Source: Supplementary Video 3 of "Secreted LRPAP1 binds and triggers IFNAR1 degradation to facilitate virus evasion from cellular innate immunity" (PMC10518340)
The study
The authors ask how viruses affect interferon signalling from outside the cell. They study LRPAP1, a chaperone-like protein that can be secreted, and IFNAR1, a type I interferon receptor, using infected cells, purified recombinant LRPAP1 (rLRPAP1), mouse brain tissue and newborn mice.

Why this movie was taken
It is the PBS-treated half of a pair; the companion movie shows cells given 200 nM rLRPAP1. HEK-293T cells were transfected for 48 h with eGFP-tagged IFNAR1 and stained with CellMask (cell membrane) and Hoechst 33342 (nuclei). They were kept with PBS on ice for 30 min, then recorded live at 37 °C with CO2 for 1 h on a CX7 imager. The paper does not list the colours; from the dyes, green should be eGFP-IFNAR1, blue nuclei and red CellMask. Single panel with black side bars; a screen cursor is visible. Printed clock 0 to 60 min; scale label 10 µm.

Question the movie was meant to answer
How do the amount and location of tagged IFNAR1 behave over one hour in cells given only PBS?

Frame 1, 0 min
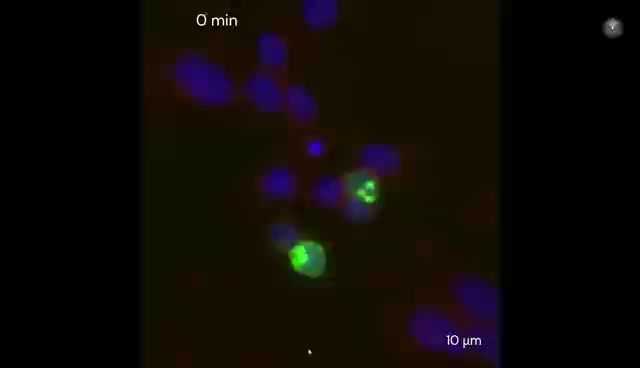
These HEK-293T cells are being asked how they handle the type I interferon receptor subunit IFNAR1 when no LRPAP1 is added. From other work, IFNAR1 is made in the ER, passes through the Golgi to the plasma membrane, and pairs with IFNAR2 when interferon binds, activating TYK2 and JAK1 and then STAT1/STAT2. It also leaves the surface by endocytosis, and ubiquitinated receptor goes to lysosomes for degradation [PMC2791231]. Ice nearly halts this traffic; warming to 37 °C lets it resume, so this hour should report basal turnover, the reference for rLRPAP1-treated cells.

At the start, only two cells clearly carry eGFP-IFNAR1 among about sixteen Hoechst-stained nuclei, as expected if few cells took up or strongly express the plasmid. Both hold much of it in concentrated internal pools: one has about three bright clusters, the other a large mass to one side of the cell, with weaker signal through the rest of the cell and along its edge. These pools are probably Golgi, ER or endosomal receptor, enlarged by overexpression, but no organelle marker distinguishes them. CellMask is too faint to establish how much receptor is at the surface. One small, intensely Hoechst-stained nucleus nearby is probably condensed in a dying cell.

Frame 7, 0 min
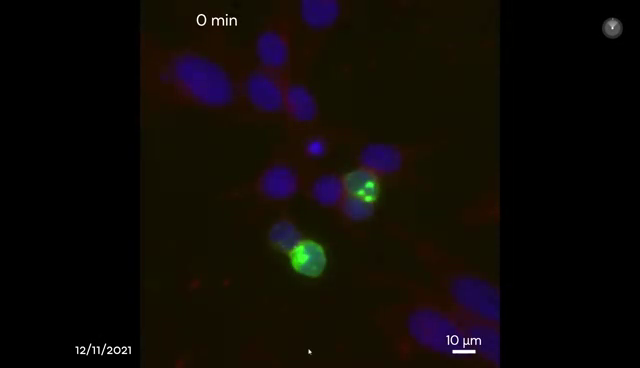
The receptor has not moved: the clock still reads 0 min, and the picture has only sharpened as video compression clears, so this is the same starting state seen better.

The more strongly expressing cell now shows its IFNAR1 pool as a lobed, patchy mass beside the nucleus rather than one solid body, with a thin rim of receptor around the cell. The brightest part of this mass is at the top of the display range, so detail inside it is hidden. The other cell keeps three compact clusters in a triangle at one side of its nucleus, plus a fainter rim. A one-sided pool beside the nucleus fits Golgi or clustered endosomes, though overexpressed receptor held in the ER remains possible. The rim could be surface receptor, but the nucleus fills much of each rounded cell, so ER squeezed into the thin surrounding cytoplasm would look similar. Diffuse signal over the nucleus is probably receptor above or below it, not nuclear IFNAR1.

CellMask now faintly traces thin processes on some neighbours, but still cannot settle how much receptor is at the surface.

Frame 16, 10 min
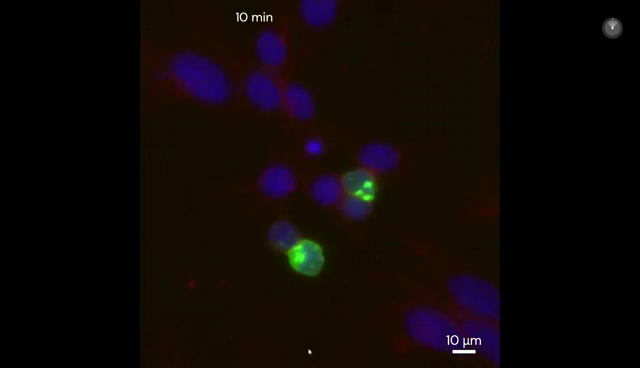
Ten minutes after recording at 37 °C began, both expressing cells still hold IFNAR1 in the same places, and the tagged receptor of each is only about 6 to 8% dimmer than at the start, so PBS and warming have triggered no large loss or redistribution. The eGFP background outside the cells darkens too, so bleaching or display could explain this small fall. One cell keeps its three clusters in the same arrangement beside the nucleus. The brighter cell's one-sided mass now resolves into two parts, a larger body and a smaller patch toward its neighbour. Far less of it is saturated in this image, so the two parts were probably there before rather than newly formed. The whole group of cells shifts together, which is stage drift rather than migration.

In other cells, endocytosis and secretory traffic move cargo within minutes, so stable pools need not mean traffic is still stalled by the cold. Delivery and removal may be balanced, or the moving receptor may be a small fraction hidden by the large internal store.

The brighter cell's neighbour also carries a few faint receptor spots, already hinted at earlier, so it is probably a weak third expresser, although overlap or spillover from the bright cell could contribute.

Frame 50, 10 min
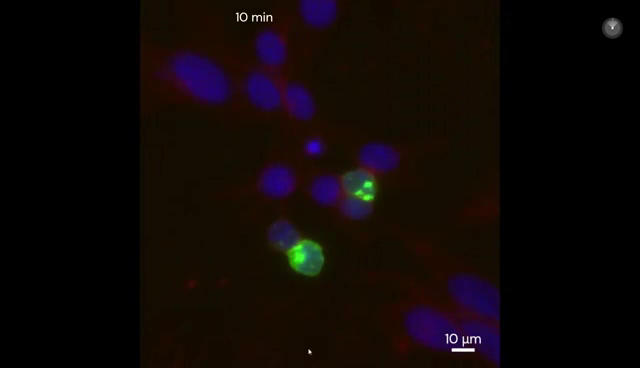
IFNAR1 shows no change here because no biological time has passed: the clock still reads 10 min and the same image is being held. The clusters in one expressing cell, and the one-sided mass and rim in the other, keep their places, and slight differences in patch edges are compression rather than trafficking. This is therefore not added evidence that the receptor is stable.

The time points shown so far are 10 min apart, which limits what the movie can say about the receptor's route. In other cells, single endosomes and secretory carriers form, move and fuse within seconds to minutes, so individual receptor carriers could come and go unseen between these images. What can be followed is the net balance: whether the large internal stores and the rim gain or lose IFNAR1 over the hour.

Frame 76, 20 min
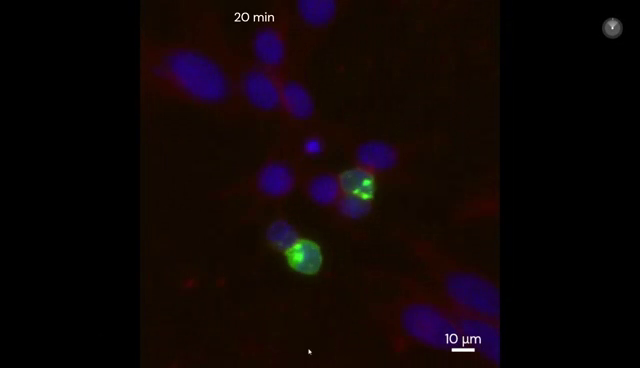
Over these ten minutes both expressing cells keep their IFNAR1 in the same internal stores, while the tagged receptor fades slightly again, to a little under nine tenths of its starting signal in each cell. In the cell with separate clusters, the receptor stays in the same three sites to one side of the nucleus, with only small changes in outline.

In the brighter cell, the two parts of the one-sided mass, the larger body and the patch toward its neighbour, now stand apart more clearly, and the rim is fainter. The two parts were already separable at 10 min, so this is better read as dim signal between them fading than as a store being rebuilt. The eGFP background is also darker again while Hoechst is unchanged, which fits bleaching of eGFP, so a dimmer rim is not good evidence that surface receptor has been internalised.

Two intervals now agree that any loss is slow, no more than about 5 to 8% in each. This does not measure turnover, because new synthesis from the plasmid could replace degraded receptor and bleaching could mimic degradation.

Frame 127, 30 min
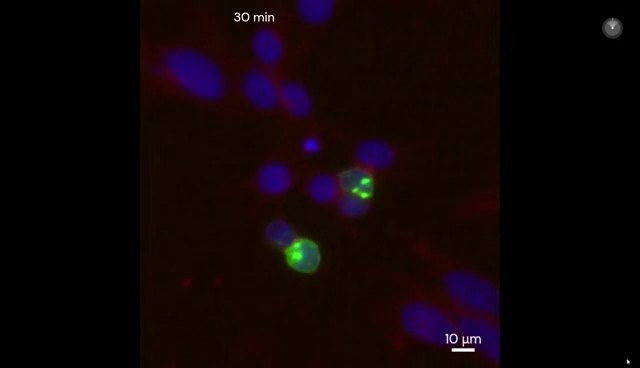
Halfway through the hour, both expressing cells still hold IFNAR1 in the same internal stores, but the tagged receptor has now faded to about 80% of its starting signal in each cell. The two cells fade by the same fraction, the eGFP background falls as well, and Hoechst keeps its brightness and nuclear edges stay equally sharp. That pattern fits bleaching of eGFP better than loss of focus, though slow degradation could add to it. One cell keeps its three clusters in the same arrangement beside the nucleus. The brighter cell keeps its two-part store on the side facing its neighbour, along with a rim that is clearly fainter than at the start.

The persistence of position says something about the stores. In other cells, individual endosomes usually move or fuse within minutes, so clusters that hold their places for 30 minutes fit better with an anchored compartment, such as Golgi, or with receptor retained in the ER, than with free endosomes. A fixed cluster of endosomes or lysosomes near the centrosome remains possible, and receptor could still pass through any of these compartments while their shape stays the same.

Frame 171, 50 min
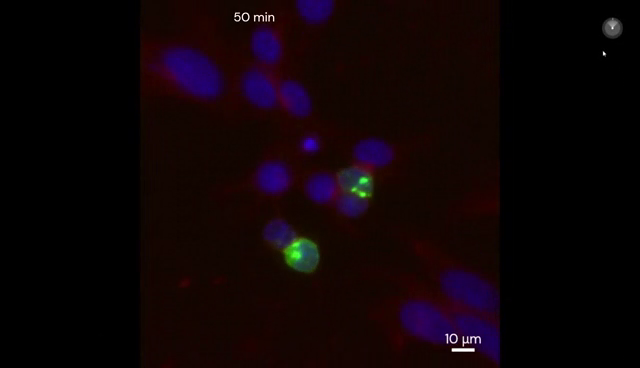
Both expressing cells keep their IFNAR1 in the same internal stores while the tagged receptor fades further, to about three quarters of its starting signal. The clock reads 50 min, but this same picture was already on screen while it read 40 min, so it shows the cells at about 40 min and gives no separate 50 min measurement.

One cell's three clusters hold their arrangement beside the nucleus and look slightly slimmer, the one nearest the nucleus dimming most. In the brighter cell the store is a compact spot with a short streak toward its neighbour. These are the same two parts seen since 10 min, now easier to tell apart as the dim signal around them fades, so remodelling of Golgi or endosomes need not be invoked. The rim persists but is weaker. Hoechst is not dimming and the eGFP background is, so bleaching probably accounts for much of this.

In other work, ubiquitinated IFNAR1 is degraded in lysosomes both after interferon and without it [PMC2791231]. Some basal degradation could therefore contribute to the fading here, while continued synthesis could hide part of it, and a small surface change would be hard to detect beside these large stores.

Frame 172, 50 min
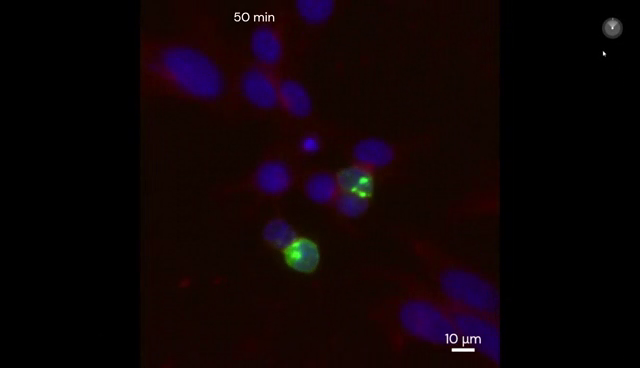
IFNAR1 shows no change here because no biological time has passed: the clock still reads 50 min and the same image is being held. The clusters in one expressing cell, and the compact spot, streak and rim in the brighter one, keep their places, so this adds no evidence about turnover.

The held view does show what this baseline rests on: two clear expressers and one probable weak one, whose faint receptor spots lie beside the brighter cell. Such unequal expression matters because, in other cells, strong overexpression can saturate receptor export or degradation, so these cells may handle IFNAR1 more slowly than cells with native amounts. The small, condensed nucleus is still intact and compact, which fits a cell already dead or dying when recording began, rather than one killed by these conditions during the hour.

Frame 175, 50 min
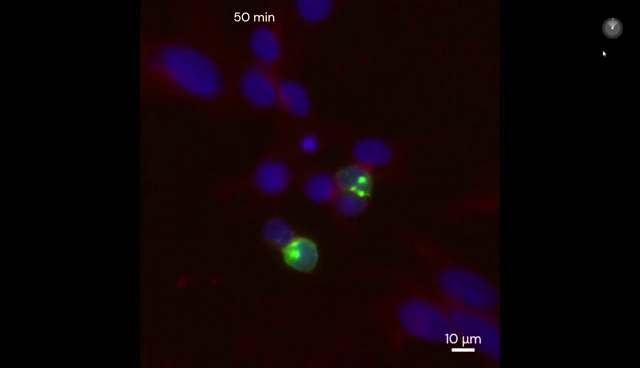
Both expressing cells keep their IFNAR1 in the same stores, and the tagged receptor is a little dimmer again, at just over 70% of its starting signal in each. All the nuclei have shifted together by a small step, as between earlier time points, so this is a new image. It is the first new one since the clock turned to 50 min, so it may be the true 50 min view, though the label cannot settle its exact time.

In one cell, the same three clusters remain beside the nucleus, slightly more compact. The brighter cell keeps its spot, its streak toward the neighbour, and a fainter rim. Because dim surroundings fade below view first, slimmer clusters need not mean that the compartments are shrinking. Receptor carriers could be exchanging within these stores unseen. The stable arrangement still favours an anchored compartment, such as Golgi or retained ER receptor, without excluding endosomes clustered near the centrosome.

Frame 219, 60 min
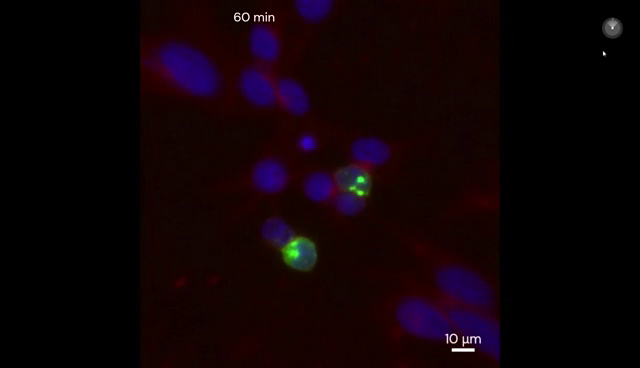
Near the end of the hour at 37 °C in PBS, both clearly expressing cells still hold IFNAR1 in the internal stores they had earlier, but the tagged receptor has faded to just under 70% of its starting signal in each. Over this last interval one cell's clusters keep their arrangement, and the brighter cell keeps its spot, its streak toward the neighbour, and its rim, which is now much weaker than at the start. All the nuclei shifted together again while the clock still read 50 min, and that image is still showing as it reads 60 min.

The fading comes in small steps, one with each new image, by the same fraction in both cells, along with the eGFP background and without any loss of Hoechst across the central group of cells. That fits bleaching at each exposure, which medium vitamins can speed for eGFP [PMC3528736], but it does not exclude slow degradation of IFNAR1. Removal of receptor that is balanced by synthesis and recycling would not show at all. This gives the rLRPAP1 movie a baseline that is itself falling by about a third, so only a larger loss would stand out. With few overexpressing cells and a faint membrane stain, it cannot settle surface changes.

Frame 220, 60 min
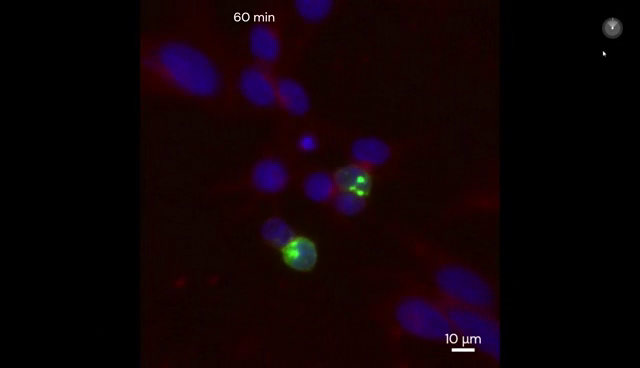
IFNAR1 shows no change here because the clock still reads 60 min and the same image is being held: the clusters in one expressing cell, and the spot, streak and rim in the brighter one, are where they were. This adds no evidence about turnover.

The final view does add a caution about the cells themselves. Both clear expressers are compact and rounded, whereas some non-expressing cells have larger, elongated nuclei that suggest a flatter, more spread shape. HEK-293T cells attach weakly and, in other work, can round up when chilled, so the ice step may have contributed, although non-expressing cells beside them also have small, round nuclei and transfection stress is possible too. The expressers' nuclei are not condensed like the small bright one, so there is no sign that they are dying. Still, rounding can alter membrane traffic, so this baseline may not represent well-spread cells.

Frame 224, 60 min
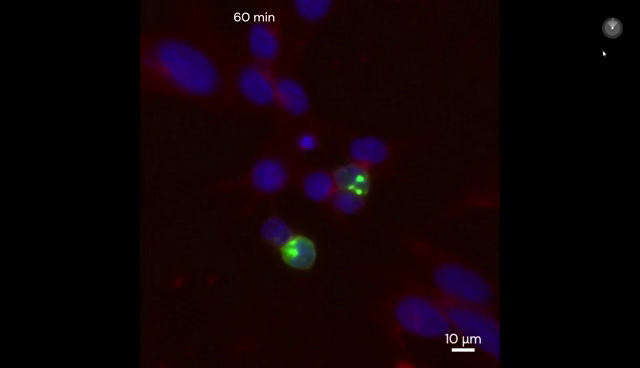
Both clear expressers still hold IFNAR1 in the same internal stores, though the tagged receptor dims once more, to just under two thirds of its starting signal. In one, the clusters keep their triangular arrangement beside the nucleus. The other keeps its spot, the streak toward its neighbour, and a weak rim.

The clock still reads 60 min, but the nuclei and receptor stores have drifted together slightly, so this is a separate exposure rather than the held view. The movie has now shown eight different images under seven printed times, so the labels are only approximate and some images are closer together than the printed 10 min or run slightly past the hour. Persistence of the clusters through all eight images fits anchored Golgi or retained ER receptor somewhat better than freely moving endosomes, but carriers moving within seconds, and modest surface exchange, would still be missed. The extra drop with an extra image is what bleaching per exposure would give, though slow degradation would fall in the same direction.

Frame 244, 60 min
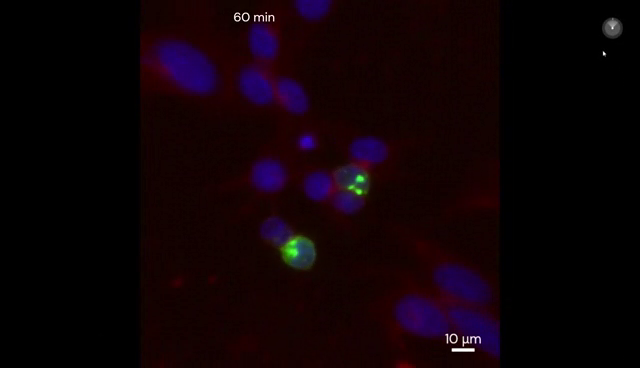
IFNAR1 shows no change here: the clock stays at 60 min, and in both expressing cells the receptor stores and rim keep their shape and place, so this is a held image and adds no evidence about turnover.

This view does show that the receptor is not confined to the large stores. A few much fainter specks lie over or beside the nucleus in both cells, including on the side away from the clusters in one of them. They are not new: a speck over the brighter cell's nucleus has kept roughly the same place since the first images while fading, and the patch on the far side of the other cell also stayed. Specks that hold their position for an hour are more like small patches of ER, fixed compartments or uneven surface receptor than carriers in transit, although a site where endosomes repeatedly gather is possible. Carriers linking the stores to the cell edge could still pass between images. Comparing only total signal with the rLRPAP1 movie could therefore miss altered surface delivery or uptake, and a surface-specific label would be needed to see it.

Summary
IFNAR1 is made in the ER, exported through the Golgi to the cell surface, and internalised for recycling or lysosomal degradation, as known from other work. Here HEK-293T cells carry eGFP-IFNAR1 without added LRPAP1, warmed after chilling, so the movie reports basal handling. At 0 min two cells clearly express it, each with a bright one-sided store beside the nucleus and weaker signal at the edge; a neighbour of the brighter cell carries faint spots, probably weak expression. For the whole hour one cell keeps three clusters in the same triangle, and the brighter cell keeps a two-part store, a spot and a streak toward its neighbour, distinguishable from 10 min on. Their signal does not hold: it falls in small steps with each new image, to about 80% by 30 min and just under two thirds at the end, by the same fraction in both cells. The eGFP background falls too, while Hoechst does not, so bleaching probably explains much of this. The stores' place fits Golgi, retained ER receptor or clustered endosomes; no marker decides.

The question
The movie answers location better than amount. In PBS, tagged IFNAR1 stays in internal stores beside the nucleus for the hour, with no visible relocation. Its displayed amount falls by about a third, and the rim and diffuse signal fall most, to about half or less. Bleaching at each exposure, a change in display level and slow degradation would all do this, and saturation in the stores hides part of their loss. Nuclear edges stay sharp, so focus is an unlikely cause. Timing is approximate, because eight different images appear under seven printed times. In the companion rLRPAP1 movie two neighbouring expressing cells fall further, to about 15% of their starting signal together, but over ten images and from an unknown light dose, so the excess is suggestive and not proof of degradation. Surface amount is unresolved, since the rim could be plasma membrane or thin peripheral ER and CellMask is faint.

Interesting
First, the clusters hold their arrangement through eight images, suggesting an anchored compartment rather than freely moving endosomes. I am confident they persist, but unsure what they are. Golgi, ER, endosome and lysosome markers, plus photobleaching of one cluster, would identify it and show whether receptor passes through.

Second, a control given no rLRPAP1 still loses about a third of its signal. If this is bleaching, fewer exposures should reduce it; if it is basal degradation, lysosome inhibitors should block it and halting synthesis should deepen it. I favour bleaching, with moderate confidence, because the cell-free background falls as well. Free eGFP cells imaged the same way would separate these.

Third, the clear expressers look compact and round, while some non-expressers have larger, elongated nuclei. Overexpression, transfection or chilling may cause rounding that alters traffic; confidence is low with two cells. Compare eGFP-only, unchilled and endogenously tagged cells, with a viability dye.

